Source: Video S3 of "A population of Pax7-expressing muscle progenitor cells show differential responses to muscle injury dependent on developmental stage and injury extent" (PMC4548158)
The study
The authors use transgenic zebrafish larvae to follow muscle-resident cells expressing pax7a, a marker of muscle progenitor cells, in uninjured muscle and after mechanical injury of a single myotome, at different larval ages.

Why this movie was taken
It is one of a set of recordings of uninjured larvae (3, 5 and 7 days post-fertilization, dpf) made to describe baseline cell behaviour; this one is 7 dpf. The live larva is anaesthetised and mounted on its side in agarose. eGFP driven by the pax7a promoter is shown in greyscale (bright = GFP). The line is kept in a pfe;mitfa pigment-mutant background; pfe reduces, but may not abolish, transgene-expressing xanthophore pigment cells in the skin. Single panel: each frame is a Z-projection of a confocal stack (1 µm steps, skin to neural tube, x40 objective), one every 30 min; the printed clock runs from 0.0 to 14.0 h. Left is anterior, top is dorsal. No scale bar is visible in the frames supplied.

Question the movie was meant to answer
Where are the GFP-positive cells in the uninjured trunk muscle at this age, and what do their shape, position and number do over time?

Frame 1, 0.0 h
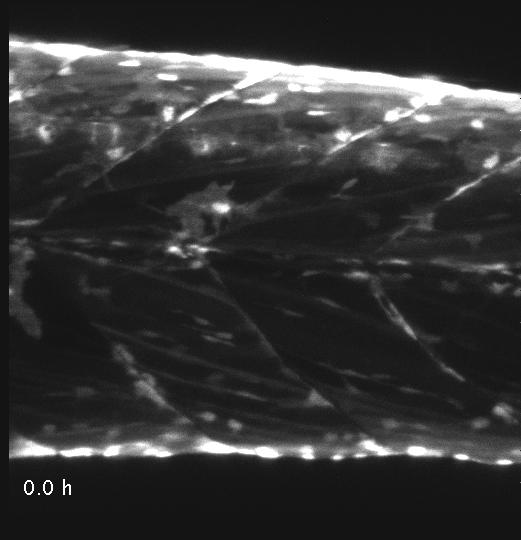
The trunk muscle of this 7 dpf larva is divided into myotomes, blocks of long contractile fibres that attach at each end to connective-tissue sheets, the vertical myosepta. The horizontal myoseptum splits each block into dorsal and ventral halves. Growth and repair depend on progenitors, many of which express Pax7; in other work these cells stay quiet along fibres and myosepta, then divide and fuse when fibres grow or are damaged. With no wound here, the movie tests how much they move, change shape or divide at rest.

Labelled cells already occupy distinct niches. Some lie stretched along the vertical myosepta, including a triangular cell at a ventral septum, while others cluster on the horizontal myoseptum. Thin spindles run parallel to the fibres within the ventral myotomes, as expected of progenitors lying against fibres. The faint long streaks may be fibres that inherited GFP from progenitors, or weak background.

Not every GFP-positive cell need be myogenic. The broad, ragged-edged cells near the horizontal myoseptum are probably residual xanthophores, and the intense dorsal and ventral margins may mix pigment cells with progenitors. Because the stack is projected, skin and deep muscle overlap. A single frame cannot show whether any of these cells is quiescent.

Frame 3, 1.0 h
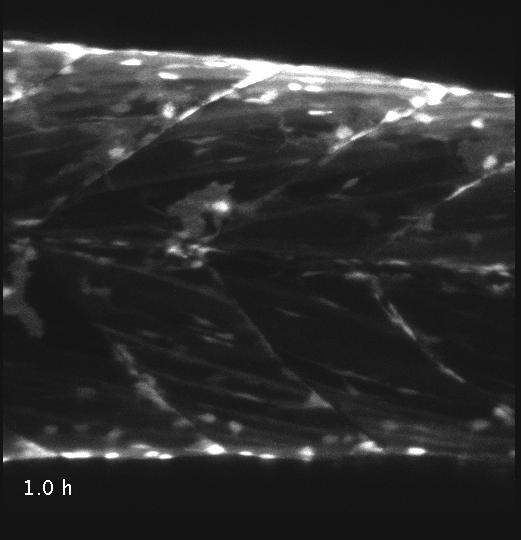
The progenitors and their neighbours stay in place over this first hour, as expected of resting cells in uninjured muscle. The triangular cell at the ventral myoseptum, the paired spindles among the ventral fibres and the cells strung along the horizontal myoseptum keep their positions and outlines. No labelled cell clearly divides, and the ragged-edged presumed xanthophore also holds its shape. One hour is too short to call any of them quiescent.

The dorsal signal does change: blurred patches across the upper myotomes fade, mostly by 0.5 h, and the glare along the dorsal margin narrows into separate cells, while some cells drop out of the ventral margin. Such a joint loss probably means the larva shifted relative to the stack, so that deep tissue near the midline, perhaps the pax7a-expressing dorsal neural tube, left the projection. Thin dorsal spindles now stand out because that haze has cleared, so they need not be new progenitors.

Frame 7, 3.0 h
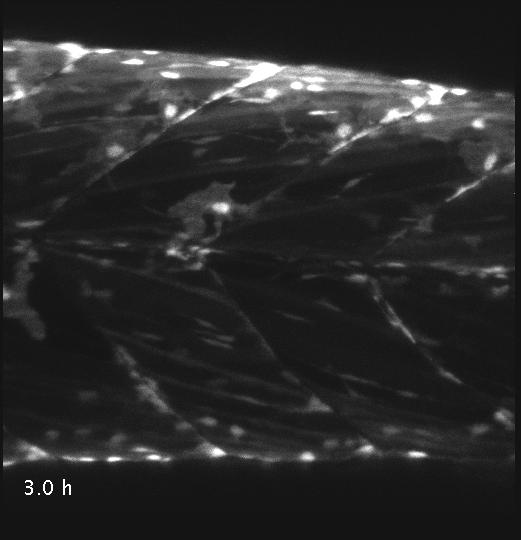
The progenitors stay in their niches but are not inert: a few remodel their shape without leaving. In a dorsal myotome, a lens-shaped cell between fibres slims and draws out a fine process at its dorsal, posterior end, clearest from 2.0 h. A rounded cell on the dorsal part of a vertical myoseptum becomes slightly more wedge-shaped along it. Such changes probably reflect actin-driven probing and altered adhesion to fibres and matrix, though slight tilting of the tissue could contribute.

Beside the next septum posteriorly, a bright oval body also elongates, but it sits at the corner of a broad, pale cell with a lobed outline, so it is probably the cell body of another xanthophore rather than a progenitor.

Most other cells, including the triangular septal cell, the paired ventral spindles and the horizontal myoseptum row, keep their places. No cell clearly divides or fuses, which fits low turnover without injury but does not prove quiescence. The presumed xanthophore near the horizontal myoseptum also keeps its outline.

Signal along the dorsal and ventral margins thins further, and the posterior-most dorsal cell dims. Continued drift out of the stack explains this more readily than cell loss.

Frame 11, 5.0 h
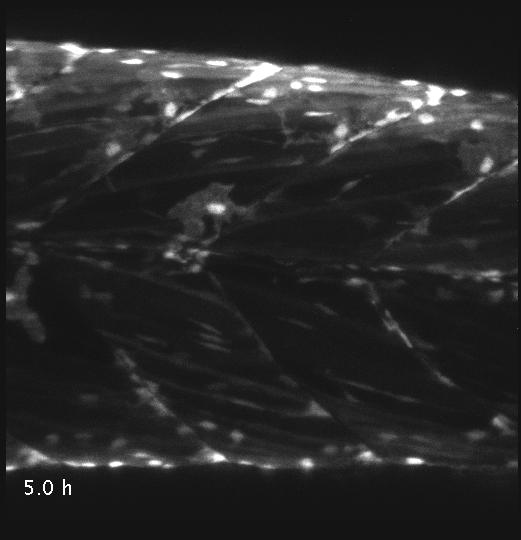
The progenitors remain anchored in their niches while a few keep adjusting their shape, so the quiet baseline now extends to 5 h. Among the ventral fibres, the closely paired spindles come apart: the upper one thins at 4.5 h, and by 5.0 h its body lies about half a cell length further anterior, leaving a faint trace behind. With the spindle above them they now form three distinct parallel cells. All three were already visible, and a faint profile lay just ahead of the one that moved, so this is probably sliding or stretching along neighbouring fibres, or a dim neighbour brightening, not division. On the posterior ventral myoseptum, an elongated cell thickens on one side while keeping its tapered tail, as if redistributing its cell body along the matrix.

The lens-shaped dorsal cell keeps its fine process extended, so that protrusion lasts for hours. The triangular septal cell persists. The posterior and ventral tissues shift together by a small amount, so those displacements reflect movement of the trunk, not cell migration. I see no clear division, fusion or loss.

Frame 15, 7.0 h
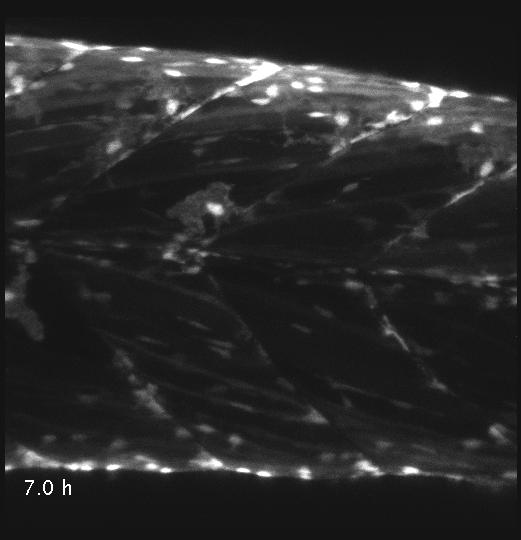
Most progenitors still hold their niches, but one labelled cell leaves its place. A rounded body resting against a dorsal vertical myoseptum elongates away from it from 5.5 h, and by 7.0 h it lies nearly one cell diameter dorsal to the septum, close to a spindle between the fibres, while septum and spindle stay put. It may be a progenitor stepping off the septum; after injury, pax7a cells detach from the myoseptum in this way (PMC10508982). Thin branches beside it leave a pigment cell possible.

On the horizontal myoseptum, a fine process from the clustered cells roughly doubles its reach posteriorly, mostly after 5.0 h. The process of the lens-shaped dorsal cell thins to a gap, but its outer tip is still visible at 7.0 h, so withdrawal is not complete. A spindle between ventral fibres shortens by 5.5 h and stays short.

Among the three ventral spindles, the middle one slides back posteriorly at about 6.5 h. The dorsal-most then shifts anteriorly while the lowest shortens and crowds against the middle one. Opposite displacement along the fibre axis suggests sliding along neighbouring fibres. All three remain, so nothing here indicates division or fusion.

The triangular septal cell and presumed xanthophore persist. The ventral margin moves outward together and its cells brighten, which better fits a changing trunk position than recruitment.

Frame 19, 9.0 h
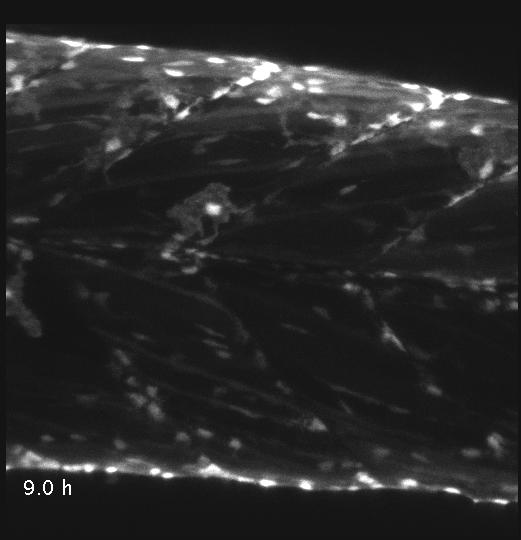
The septal cells pull apart into more separate, compact bodies, mostly within their niches. On the anterior ventral myoseptum, a lobed mass breaks up between 7.0 and 7.5 h, leaving at least three bodies. Over the same hour and a half the triangular septal cell draws in its anterior part, losing about a third of its projected area by 8.5 h and gaining a ragged edge. Dorsal septa turn from nearly continuous streaks to beads, and the posterior septal cell broadens as its tail shortens. Retraction would explain all this, though the trunk was still shifting and a tilting septum could contribute. Division is unlikely: in the study's uninjured 5 dpf recording, dividing cells round up, brighten and stand as a pair at the same 30 min sampling, and none does so here.

The rounded cell that left the dorsal septum reaches the neighbouring spindle by 7.5 h and stops. Two other dorsal cells between fibres, separate at 7.0 h, touch from 7.5 h; whether they adhere, overlap or fuse cannot be told. Among the ventral spindles, the dorsal-most slides back posteriorly after 8.0 h while the crowded pair separates.

The presumed xanthophores persist with more fringed edges, and the thin branched processes that become clearer dorsally probably belong to such cells.

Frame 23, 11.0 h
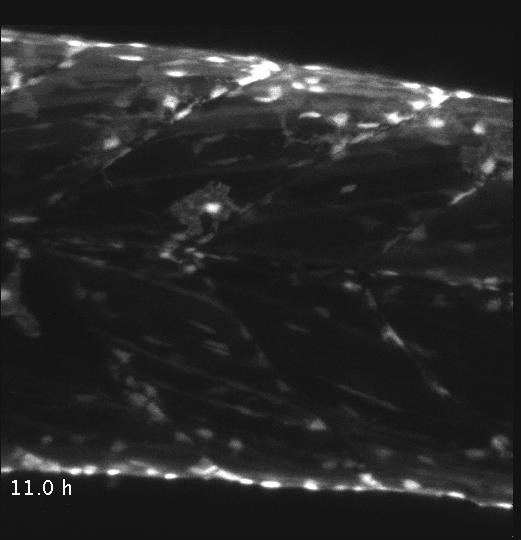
The progenitors keep switching between compact and stretched forms while staying in their niches. On the posterior ventral myoseptum, a cell that was rounded at 9.0 h stretches along the septum into a tapered body from about 10.0 h. The triangular septal cell smooths its ragged anterior edge but does not regain its earlier size.

In the ventral myotome just posterior to it, a spindle slides anteriorly by about half its length towards a thin streak on the same line, and by 10.5 to 11.0 h the two form one continuous, narrow profile. This is the best candidate so far for fusion or elongation into a fibre, but end-to-end overlap would look the same. In the anterior ventral myotome, a spindle that was short at 9.0 h slides posteriorly, lengthens and dims by 10.5 h. In the trio behind it, the dorsal-most spindle shifts slightly anteriorly while the other two overlap again, further evidence of reversible sliding.

The anterior septal cluster keeps its separate bodies without clearly adding more. Dorsally, one spindle arches, while a flat cell and its rounded neighbour, already distinct at 9.0 h, touch and together make a hooked outline. The presumed xanthophore persists, but a thin arm curving from it towards the horizontal myoseptum shows a gap by 10.5 h, leaving a short rod.

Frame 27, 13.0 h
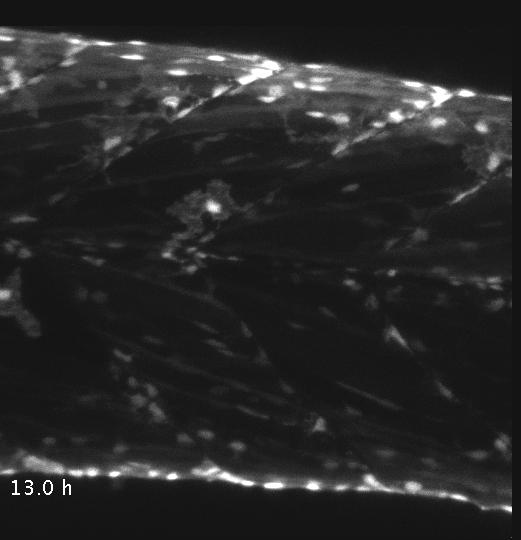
The progenitors keep trading stretched for compact forms at their attachment sites, now with several clear roundings. In the posterior dorsal myotome, a thin cell beside a vertical myoseptum shortens steadily from 11.5 h and draws up to the bright septal cell, becoming a small compact body by 13.0 h. An elongated cell on the horizontal myoseptum likewise rounds up by 12.5 h. Further ventrally along that dorsal septum, a blunt cell does the reverse, thinning into a wedge. Release of adhesions at one end and spreading at another would explain both. Rounding can precede mitosis, but neither compact cell visibly divides.

The triangular septal cell stays in place but becomes narrower and ragged again, so its edge is repeatedly remodelled. In the ventral trio, the overlapping pair slips apart along the fibre axis, which argues against fusion. The narrow profile formed by 11.0 h just posterior to the triangular cell stays continuous, so that joining has not reversed.

The dorsal spindle that had arched straightens. The hooked outline beside it reads again as a flat cell next to a rounded one, the same two bodies as before, so it marks contact or overlap and not division. The presumed xanthophores persist, their edges increasingly fringed.

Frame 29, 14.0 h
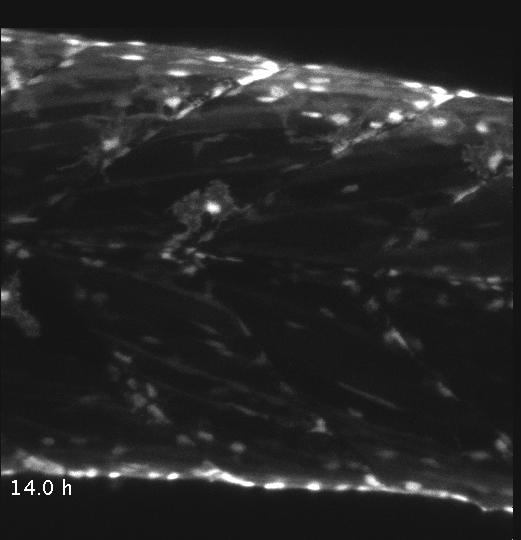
Most progenitors finish the recording still in their niches, making small, partly reversible shape changes. On the ventral half of a vertical myoseptum, a compact oval cell stretches along the septum between 13.5 and 14.0 h, probably by spreading along the matrix. On the posterior dorsal septum, the recently thinned wedge becomes blunt again. In the ventral trio, the separated pair draws partly together at 13.5 h and is slightly offset again at 14.0 h, a small repeat of its sliding.

The small cell that rounded beside the bright septal cell stays single to the end, so its rounding gave no visible division. The triangular septal cell persists in its compact form, and so does the presumed xanthophore with its fringed edge.

Over 14 h, I see local remodelling and one short step off a dorsal septum, without clear division or long-range migration. Because the uninjured 5 dpf recording, sampled at the same interval, catches several divisions as bright rounded pairs, their absence here supports a low-turnover resting pool at this age. Fusion is less certain: one pair of aligned ventral profiles joined by 11.0 h and stayed joined. Projection overlap and fading signal still prevent an exact count.

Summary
Growing trunk muscle keeps progenitors against fibres and at the connective tissue where fibres attach. In this uninjured larva, most pax7a-reporter cells stayed in those niches for 14 h while repeatedly changing shape. A dorsal cell between fibres extended a process by 3.0 h; the process thinned by 7.0 h and its tip faded only after 8.5 h. A rounded body stepped off a dorsal septum by nearly one cell diameter (5.5 to 7.5 h). Three ventral spindles slid along the fibre axis from 4.5 to 14.0 h. Septal cells compacted between 7.0 and 9.0 h: an anterior ventral mass broke into separate bodies and the triangular cell lost about a third of its area. One cell beside a dorsal septum rounded by 13.0 h but did not divide. Cycles of protrusion and adhesion probably drive these changes, although tilt, drift and fading contribute. Broad pale cells, probably xanthophores, persisted but became fringed. Early loss of dorsal signal (0.0 to 0.5 h) probably reflects the neural tube leaving the stack.

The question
The movie answers location best: GFP-positive cells lie along vertical myosepta, on the horizontal myoseptum and between fibres (0.0, 7.0 and 14.0 h). Shape is also clear: spindles, wedges and compact bodies interconvert, often reversibly (3.0, 7.0 and 11.0 h). Positions change by local sliding and one short exit from a septum, with no long-range migration. Number is only partly answered. No cell divided as those in the uninjured 5 dpf recording do, rounding, brightening and pairing at the same 30 min interval. Detectable bodies did not increase; in the ventral half they fell by about a third from 1.0 to 14.0 h as the signal dimmed, so an exact count is not possible. GFP alone cannot separate progenitors from pigment cells or prove quiescence, and this is one larva.

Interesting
1. Septal cells separate across several myotomes within about two hours (7.0 to 9.0 h), and pigment-like cells become fringed. This could mean collective loosening of contacts, tissue tilt, or a response to prolonged anaesthesia and illumination; in the 5 dpf recording broad pale cells also become branched within hours. Moderately sure it occurs, unsure why. Test with membrane and nuclear reporters, lower light doses and larvae imaged only at the start and end.

2. In the ventral myotome just posterior to the triangular septal cell, a spindle and a streak, linked by a faint thread at 3.0 h, close up into one long, thin profile by 11.0 h, still present at 14.0 h. It could be fusion, a progenitor elongating towards a myocyte, or aligned neighbours overlapping. Sure they join in projection, low confidence in the cause. Test with a myogenin reporter and single-cell labelling.

3. From the cluster on the horizontal myoseptum, a fine process lengthens posteriorly, mostly from 5.5 to 8.0 h, and stays out, becoming beaded, to 14.0 h. It could be a progenitor probing the matrix, or a xanthophore projection. Confident it grows, unsure which cell owns it. Test with a xanthophore marker and mosaic membrane labelling at shorter intervals.

